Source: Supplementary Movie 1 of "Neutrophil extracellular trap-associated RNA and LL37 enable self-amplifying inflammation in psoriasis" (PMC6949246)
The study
The authors work with primary neutrophils (PMNs) from human blood and ask how they respond to RNA, DNA and the antimicrobial peptide LL37, including whether they release neutrophil extracellular traps (NETs) and what these contain. The context is psoriasis.

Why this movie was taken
It is the unstimulated condition (label "Unstim.") of a live-cell set; companion movies show cells given RNA-LL37 complexes or PMA. PMNs are from one healthy donor, representative of n=6. Four panels show one field, left to right: DNA (Hoechst 33342, blue, nuclei), RNA (SYTO RNAselect, green), BF (bright field) and DIA (transmitted light; tiny software text below seems to read Ph2, perhaps phase contrast). The red frame round the RNA panel is unexplained, probably from the software. Widefield microscope, 40x objective. Methods: one image every 3 min for at least 2 h; the movie description says 3 h in total. The file has only about 29 distinct frames, so the real interval is unsure. No clock or scale bar is visible.

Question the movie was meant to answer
Without added stimulus, what happens over time to the cells and to their DNA and RNA signals?

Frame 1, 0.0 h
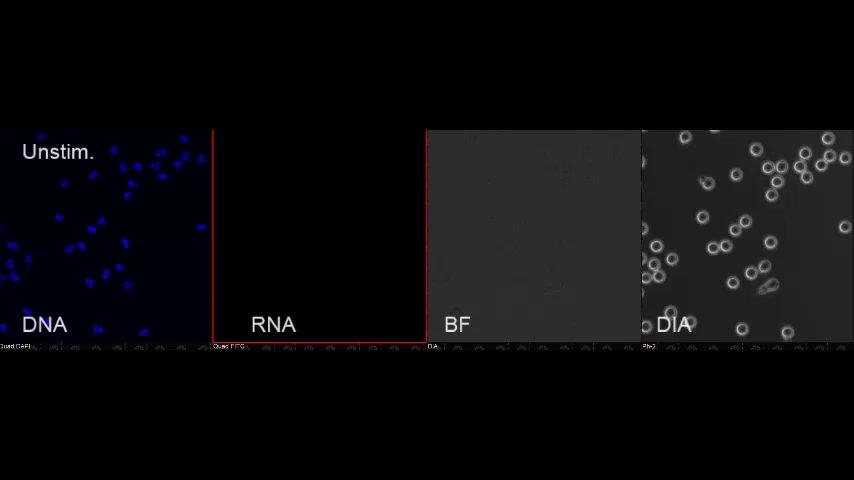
These are resting human neutrophils, short-lived blood cells that patrol for microbes and carry a segmented nucleus, granules full of proteases and antimicrobial peptides such as LL37, and relatively little RNA. When strongly activated, neutrophils are known to flatten, decondense their chromatin as the nuclear lobes merge, and in some cases expel it as NETs. The companion movies test whether RNA-LL37 or PMA provokes this; here the cells get no added stimulus, so the movie shows what isolation, settling on the dish and imaging do by themselves.

At the start the population looks quiescent and intact. Nearly every cell is round with a smooth, bright phase rim, as expected of cells that have settled but barely spread. Only a couple, one elongated and one with a small protrusion, have broken symmetry, probably early polarisation on the surface. Hoechst, which enters living cells, marks one compact nucleus per cell, several of them bent or notched as lobed nuclei would be, though individual lobes are not resolved. No diffuse clouds or strands of DNA lie between cells, so there is no sign of NETs. SYTO RNAselect shows neither cells nor background. In the companion movies resting cells stand only slightly above a faint even background, so the black level here probably hides such a weak signal; its absence rules out bright extracellular RNA deposits but says little about RNA inside the cells.

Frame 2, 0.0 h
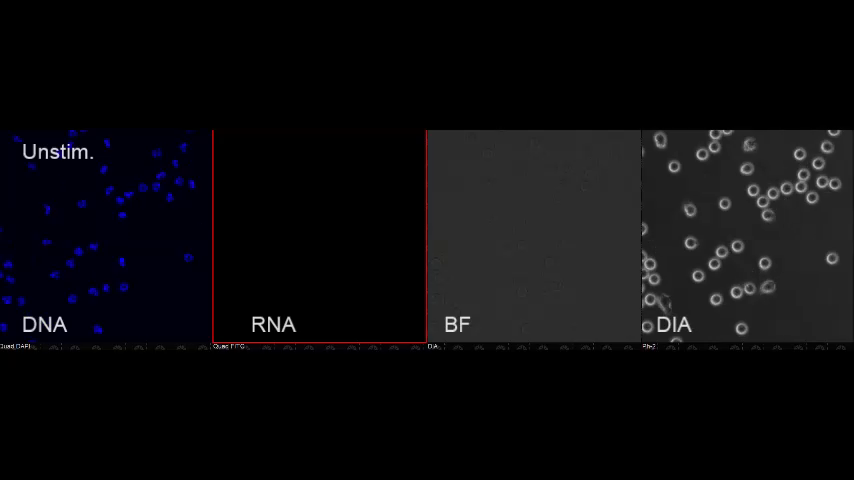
The neutrophils remain largely quiescent, but they already differ in how firmly they hold the dish. Most round cells and their nuclei shift in roughly the same direction by about two cell widths, while the elongated cell low in the field keeps its place and shortens to an uneven oval. Stage movement would carry that cell too, so fluid probably sweeps loosely held cells past an anchored one, and the shift is not evidence of crawling. Neighbours change spacing by up to about a cell's width, and some touching pairs come apart, so adhesion among the loose cells is still weak.

An irregular, spread cell now lies at the lower left, where none was before; it is probably a drifting cell that caught and flattened within one interval. A few others have notched or uneven rims, and one entering near the upper edge is grainy and spread. Contact with the dish probably engages integrins and drives actin-based protrusion, as is known for neutrophils on glass or plastic; slight priming during isolation could add to it.

Nuclei stay compact, with no extracellular DNA and no detectable RNA signal, so these shape changes do not amount to NET release.

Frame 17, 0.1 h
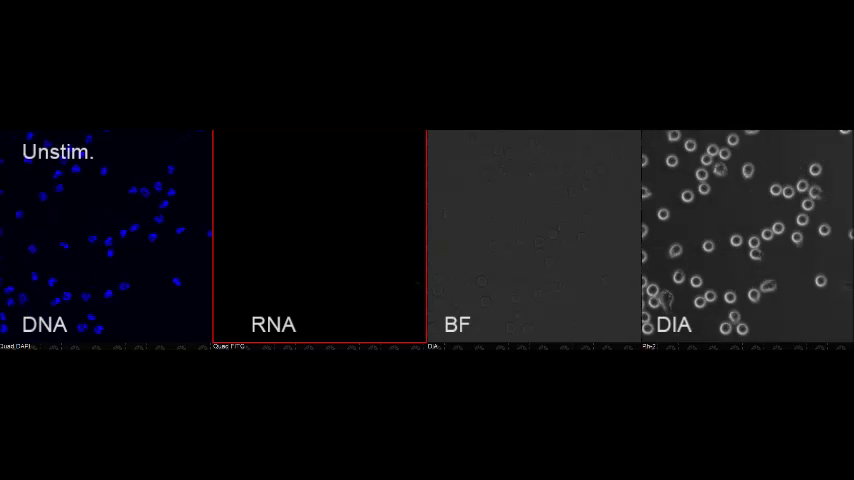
The neutrophils separate more clearly by how firmly they hold the dish. Most round cells drift about three cell widths in roughly the same direction, some in loose chains, while the two spread cells low in the field and an oval one higher up stay almost where they were. The nucleus of the elongated cell near the lower chain stays too, so fluid flow still seems to sweep weakly held cells past anchored ones, and the long displacements are not evidence of crawling.

More cells also break their round outline. One beside the upper group has an open, ragged rim, another has put out a small tail, and the notched cell below the chain has opened further. These are probably actin-driven protrusions as integrins engage the surface, though some of these cells still drift, so shape change does not yet mean firm attachment.

Nuclei remain compact and are brighter across the whole population than at the start, probably because Hoechst is still loading. Neither extracellular DNA nor an RNA signal appears: early spreading without NET release.

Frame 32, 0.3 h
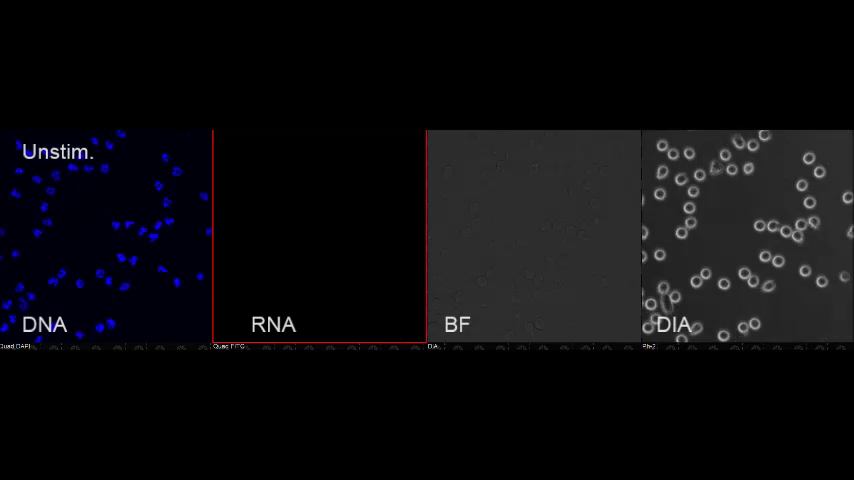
The neutrophils continue to divide into loosely held and anchored cells. The round cells are rearranged again, by enough that most can't be traced individually. The oval cell in the upper field and the two spread cells in the lower field keep their places, and the ragged cell beside the upper group apparently does too. That cell probably now grips the dish, so its spreading has become attachment.

Spreading is reversible. The anchored cell near the lower chain has shortened from an elongated, uneven shape to a smooth oval without leaving its spot, as expected if actin protrusions extend and retract around stable contacts.

The anchored cell at the lower left has a broader, dimmer, elongated nucleus than its neighbours, and more clearly so than before. Flattening probably spreads its lobes; early decondensation or defocus are also possible. Its Hoechst signal stays within the cell, and no extracellular DNA or RNA signal appears, so this is not NET release.

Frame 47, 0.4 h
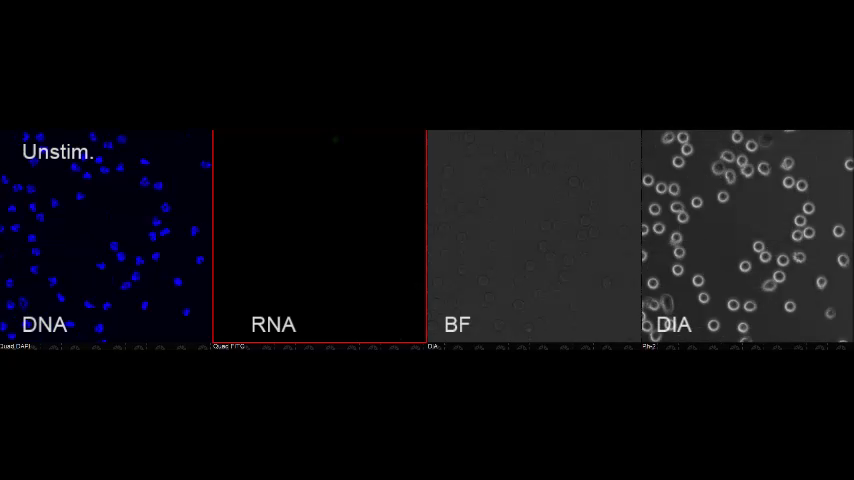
The neutrophils are still mostly resting, with a small anchored set amid a loose majority. Round cells are rearranged again beyond tracing. The spread cell at the lower left, the oval cell near the lower chain and the ragged cell in the upper field keep their places, so their adhesion is holding. Several cells now sit beside the ragged one, some of them oval or uneven. Its contacts may be catching drifting neighbours, although chance crowding or attraction by released signals would look similar.

The broad nucleus at the lower left remains dim but confined to its cell and has not clearly expanded, which favours flattening over progressive decondensation.

A first, very faint SYTO RNAselect spot appears near the upper edge, over a body that lacks the bright phase rim of its neighbours. A nucleus coincides with it, dimmer than the others but no broader, so this is probably a damaged neutrophil whose nucleic acids bind more of the dye rather than free debris. The attached cells stay RNA-dark, and no extracellular DNA appears.

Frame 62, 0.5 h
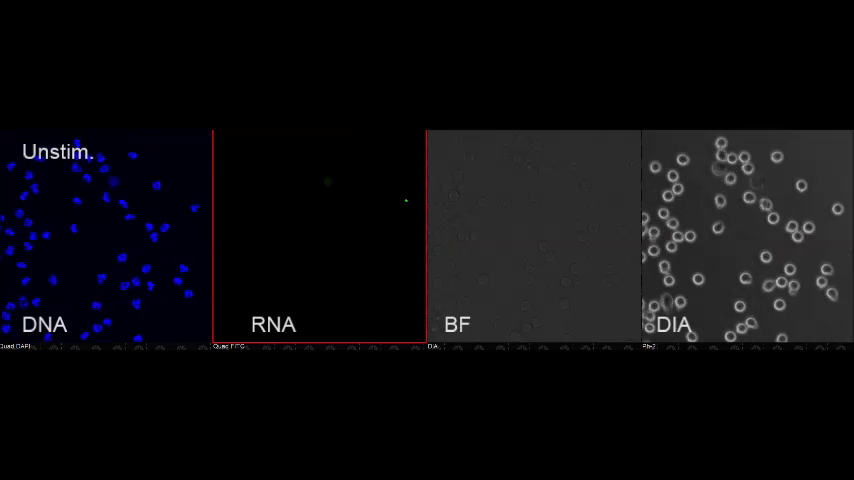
Most neutrophils remain unstimulated in appearance, but one now looks dead or dying. In the upper field, a rounded body has lost the bright phase rim of its neighbours and carries a broad, dim, even Hoechst signal with no lobes, matched by faint SYTO RNAselect. It lies where the flow would have carried the RNA-positive body from the upper edge, so it is very probably the same cell. Its nucleus is now broader and about a quarter dimmer at its peak, with nearly the same total Hoechst signal: the chromatin has probably loosened inside the cell without leaving it, as happens in necrosis or late apoptosis, though defocus would look similar. An early NETing cell is possible, but no DNA spreads beyond its outline.

A separate, sharp RNA spot lies at the rim of a round cell, away from its nucleus. It could be an attached particle or cell fragment; one frame cannot show release.

The round cells keep drifting, while the ragged, oval and lower-left spread cells hold their places. The lower-left nucleus stays dim but no larger, again favouring flattening.

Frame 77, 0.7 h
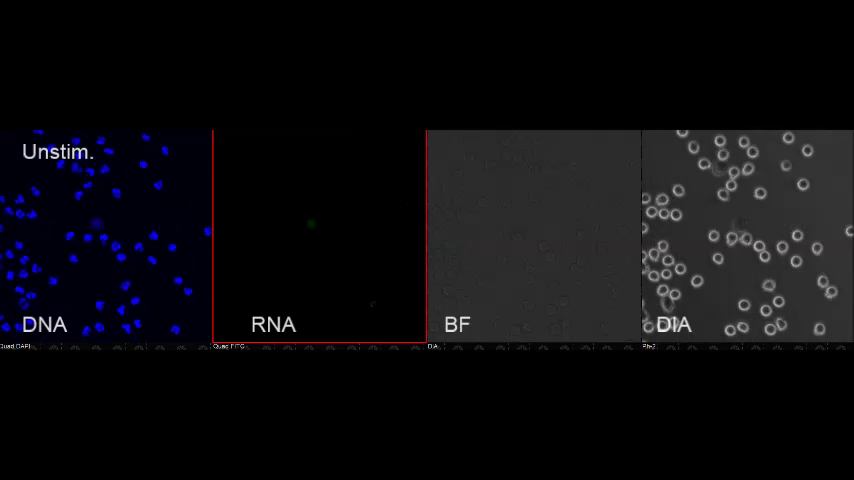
The neutrophil population stays resting, and the damaged body turns out to be a drifter. The same broad, even, dim Hoechst patch with matching SYTO RNAselect now lies about mid-field, displaced in the same direction as the round cells. It is therefore not attached, and its paired signals make it very probably the same body. Its RNA signal has grown by roughly half while its Hoechst signal barely changes in height or total, so focus is unlikely to explain the rise. Dye is probably still accumulating on newly accessible nucleic acid while the DNA stays inside, which fits a dead cell better than one actively expelling a NET.

The sharp RNA spot is gone from where it was, and only a faint mark appears elsewhere, away from any obvious cell. The spot was probably a passing particle, though I can't tell whether the mark is the same object.

The lower-left spread cell, the oval cell and the ragged cell keep their places. The lower-left nucleus remains dim but uneven, with separate brighter patches, as expected of lobes splayed in a flattened cell and unlike uniform decondensation. Its DNA remains confined, and the round cells stay RNA-dark.

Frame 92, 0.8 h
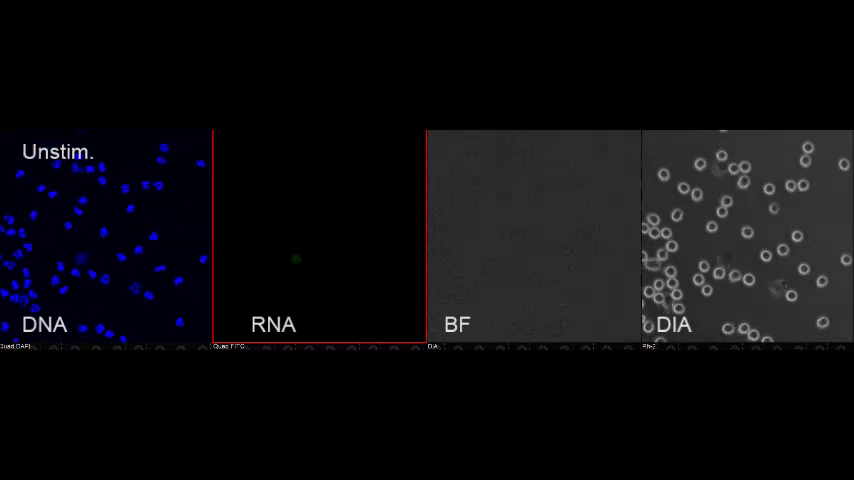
Adhesion rather than NET release remains the main response, and a few more neutrophils are flattening. Near the lower chain, a smooth oval cell has given way to a broad, grainy one with a dimmer, wider nucleus, about a cell's width away. It is probably the same cell spreading again, though a newly caught neighbour is possible. At the left edge, another cell now has a wide, uneven rim. The lower-left spread cell and the ragged upper cell hold their places; round cells now crowd against the former.

The damaged body moves with the chain of round cells below it, keeping nearly the same spacing. It is thus carried in the same flow, close to their layer, rather than floating well above them. Its SYTO RNAselect signal is now about twice that at 0.5 h, while its Hoechst patch keeps nearly the same total and stays compact, so dye binding increases without visible shedding of DNA. One drifting nucleus shows lobes around a dark gap, consistent with preserved segmentation. No extracellular DNA appears.

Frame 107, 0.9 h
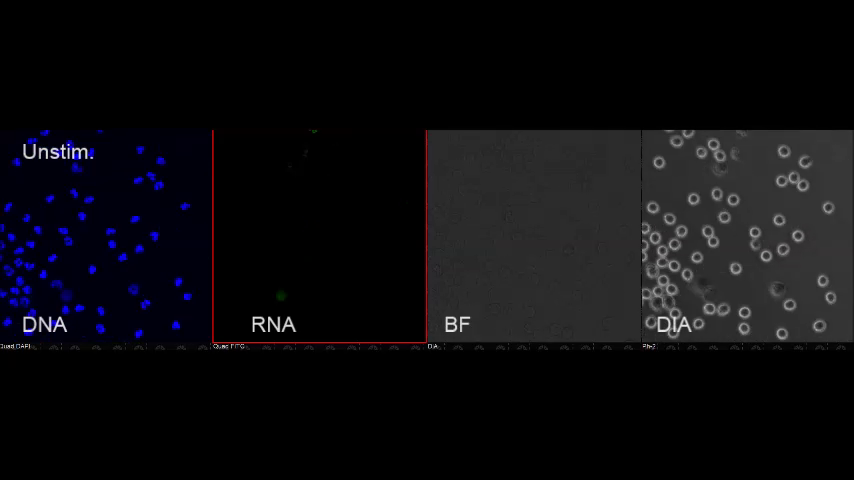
Coherent drift still carries most of the unstimulated neutrophils, while another may have settled and spread. Many round cells move about three cell widths in the same direction, roughly keeping their pairs and spacing, so this is passive transport rather than crawling. The damaged body travels with them, its SYTO RNAselect signal still rising slowly and its Hoechst patch still compact. The ragged upper cell and the grainy cell near the former lower chain resist the flow. The left-edge cell with the wide rim shifts only about half a cell width, perhaps by reshaping.

Beside the damaged body, a broad, dim nucleus in a grainy, spread-looking outline now lies where a round cell with a compact nucleus was. That cell probably caught on the dish and flattened, though a replacement is possible.

Very faint RNA marks appear in the upper field, one over the ragged cell and one at a blurred body beside it. Captured debris or slight dye entry could explain them. No DNA spreads outside cells.

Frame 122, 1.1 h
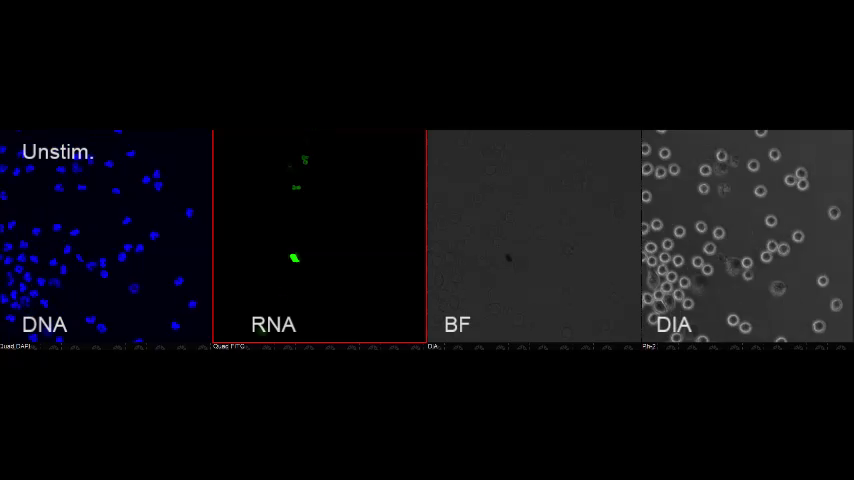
More unstimulated neutrophils attach and flatten, and the new bright RNA spot probably doesn't come from a cell. It is sharp-edged, lies beside a grainy, spread cell, appears within one interval, and coincides with a dark speck in bright field and a narrow Hoechst-channel streak. Neutrophil RNA should not absorb light like that, so this is more likely a dye aggregate or pigmented, autofluorescent debris than RNA release or a NET, though cell debris with bound dye remains possible.

That neighbouring cell has a broadened, dimmer nucleus where a compact, round cell lay before; it probably caught and spread, though replacement by a drifting cell is possible. The spread cell formerly beside the damaged body has held its place as round cells rearranged, supporting attachment. The damaged body has drifted on at its usual pace to the bottom of the field, with its Hoechst and RNA signals still paired.

SYTO RNAselect is clearer and patchy over grainy bodies near the ragged upper cell. Dye entry into compromised cells or captured debris could explain this. DNA still forms no extracellular strands.

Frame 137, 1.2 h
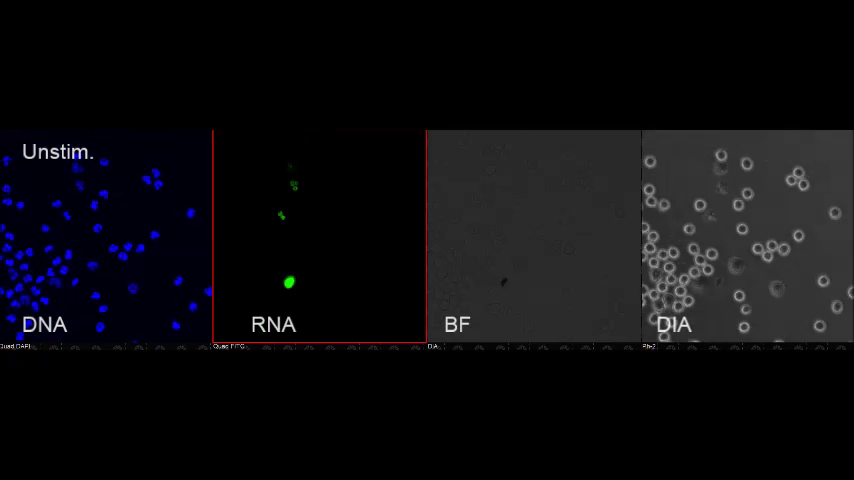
The neutrophil population is settling: nearly half of the nuclei now keep their places over one interval, against about a quarter before. The RNA-positive material is mostly drifting, and two grainy bodies now look like damaged neutrophils rather than debris caught by the ragged cell. Each carries its own Hoechst signal, one dim, the other compact and two-lobed, and both move past the ragged cell together, which keeps its place with a faint RNA signal that is slightly stronger than before. SYTO RNAselect in the lower body forms two spots resembling its nuclear lobes, so dye probably enters a leaky cell and binds inside. Segmentation persists there, which argues against NET formation.

The bright RNA object travels roughly the same way with its dark bright-field speck, leaving the spread cell behind. It is thus a loose absorbing particle, not RNA released by that cell.

That spread cell holds its place with a broad, dim nucleus. Several round cells toward the right edge barely move, so they may have attached without flattening. No extracellular DNA appears.

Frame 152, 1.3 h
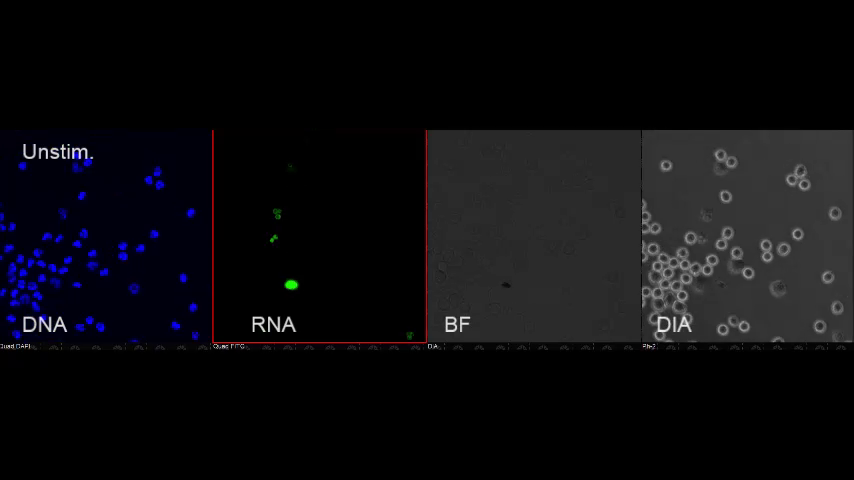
Most neutrophils remain intact without stimulus, and the two leaky ones are simply carried past the settled cells. Both move down the field in the usual drift direction, though not equally far, and each keeps its SYTO RNAselect and Hoechst signals together. The dye therefore travels with the damaged cell, and neither signal has visibly spread, which still argues against NET release.

A third faint, patchy RNA signal appears at the lower right over a grainy body. It probably drifted in from the edge, though a local cell becoming leaky is possible.

Most round cells on the right side barely move, supporting attachment without flattening, but one of a small cluster is missing and probably came loose. The spread cells keep their places, and their broad, dim nuclei show no clear enlargement.

The bright absorbing particle has hardly moved, only turned, so it may have snagged or settled on the dish. No extracellular DNA appears.

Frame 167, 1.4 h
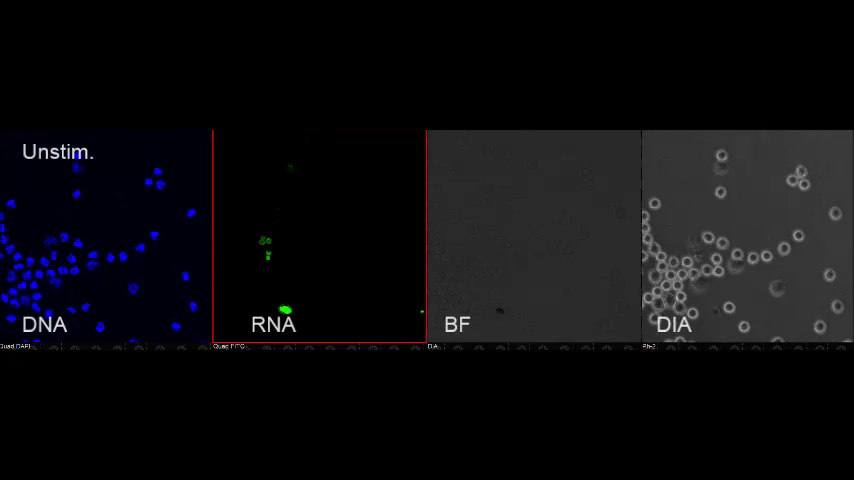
Settled neutrophils act as fixed obstacles while loose cells pack around them. The spread cells, the ragged cell and most right-hand round cells keep their places, and their nuclei stay compact or dim but no wider. Round cells rearrange within the left-hand crowd, and one beside the ragged cell is gone, so weak adhesion still limits the rest.

Both leaky cells drift on, the upper one farther, closing their gap. In the two-lobed cell, the nucleus turns from oblique to upright and its paired SYTO RNAselect spots turn with it. That supports dye bound at the nuclear lobes, although this dye can also bind some DNA. The dimmer cell now shows two Hoechst patches matched by two RNA patches, so it too probably keeps its segmentation.

The absorbing particle moves again with its dark speck, so any snagging was temporary. The patchy lower-right body is gone, which favours a drifter over a local cell becoming leaky. A tiny RNA spot at the right edge has no matching nucleus, probably debris. No DNA spreads outside cells.

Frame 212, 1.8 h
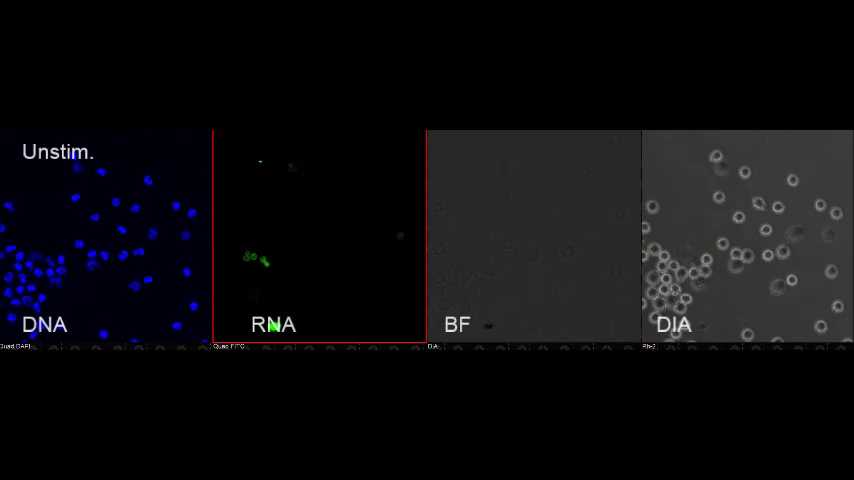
Flattening continues without stimulus, and this time a neutrophil spreads on the spot. The cell at the right end of the short chain first stays round, then becomes broad and grainy while its nucleus dims and widens, within one interval and without displacement. This strongly favours attachment and actin-driven spreading over replacement by a drifter. In the older spread cell below, the ring-like nucleus opens into separate lobes rather than smoothing out, so its chromatin does not appear to be dispersing. The ragged upper cell is different: it stays in place with a weak but lasting RNA signal, and its nucleus has faded to about three-quarters of its 0.8 h peak while compact nuclei elsewhere keep theirs. Slow chromatin loosening in a dying cell would explain both.

Transport is uneven. The upper trio comes apart, and new round cells enter and scatter down the field, one with a pointed rim. The leaky pair and the absorbing particle move early, then nearly stop, the pair beside the left-hand crowd, probably because they snag. SYTO RNAselect stays with the pair's nuclei.

Near the right edge, a grainy body with dim Hoechst and faint RNA signal appears close to where a round cell lay; sudden leakiness or replacement could explain it. No extracellular DNA is visible.

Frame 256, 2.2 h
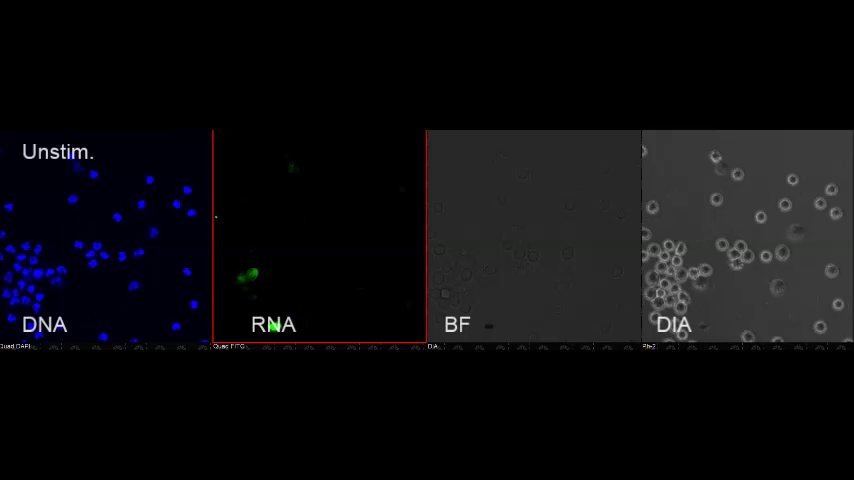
Flattening can reverse again. In the mid-field chain, the neutrophil with the dim, broad nucleus keeps its place and draws in to a smaller outline with a brighter but notched rim, and its nucleus becomes compact and bright. Its protrusions have probably retracted, letting the nucleus round up, which argues against irreversible chromatin decondensation; shrinkage of an ageing or dying cell would look similar. Arriving round cells join this chain and stay, while others pass on.

The leaky body from the right edge drifts past the older spread cell and down the field, nearly five cell widths per interval, then disappears with its faint SYTO RNAselect and dim Hoechst. This favours replacement over sudden leakiness there. It also shows that flow persists while about four-fifths of the nuclei hold still, so most cells have probably gained grip.

The ragged upper cell keeps fading where it sits: its nuclear peak is now little more than half its 0.8 h level and its RNA signal persists, which favours slow death over simple spreading.

The leaky pair creeps into the left crowd. Its RNA signal loses the separate lobes and becomes broader and smoother. Nuclear breakdown is possible, but defocus and overlap with neighbours are equally plausible. The tiny, nucleus-free RNA spot drifts off like debris, and no extracellular DNA appears.

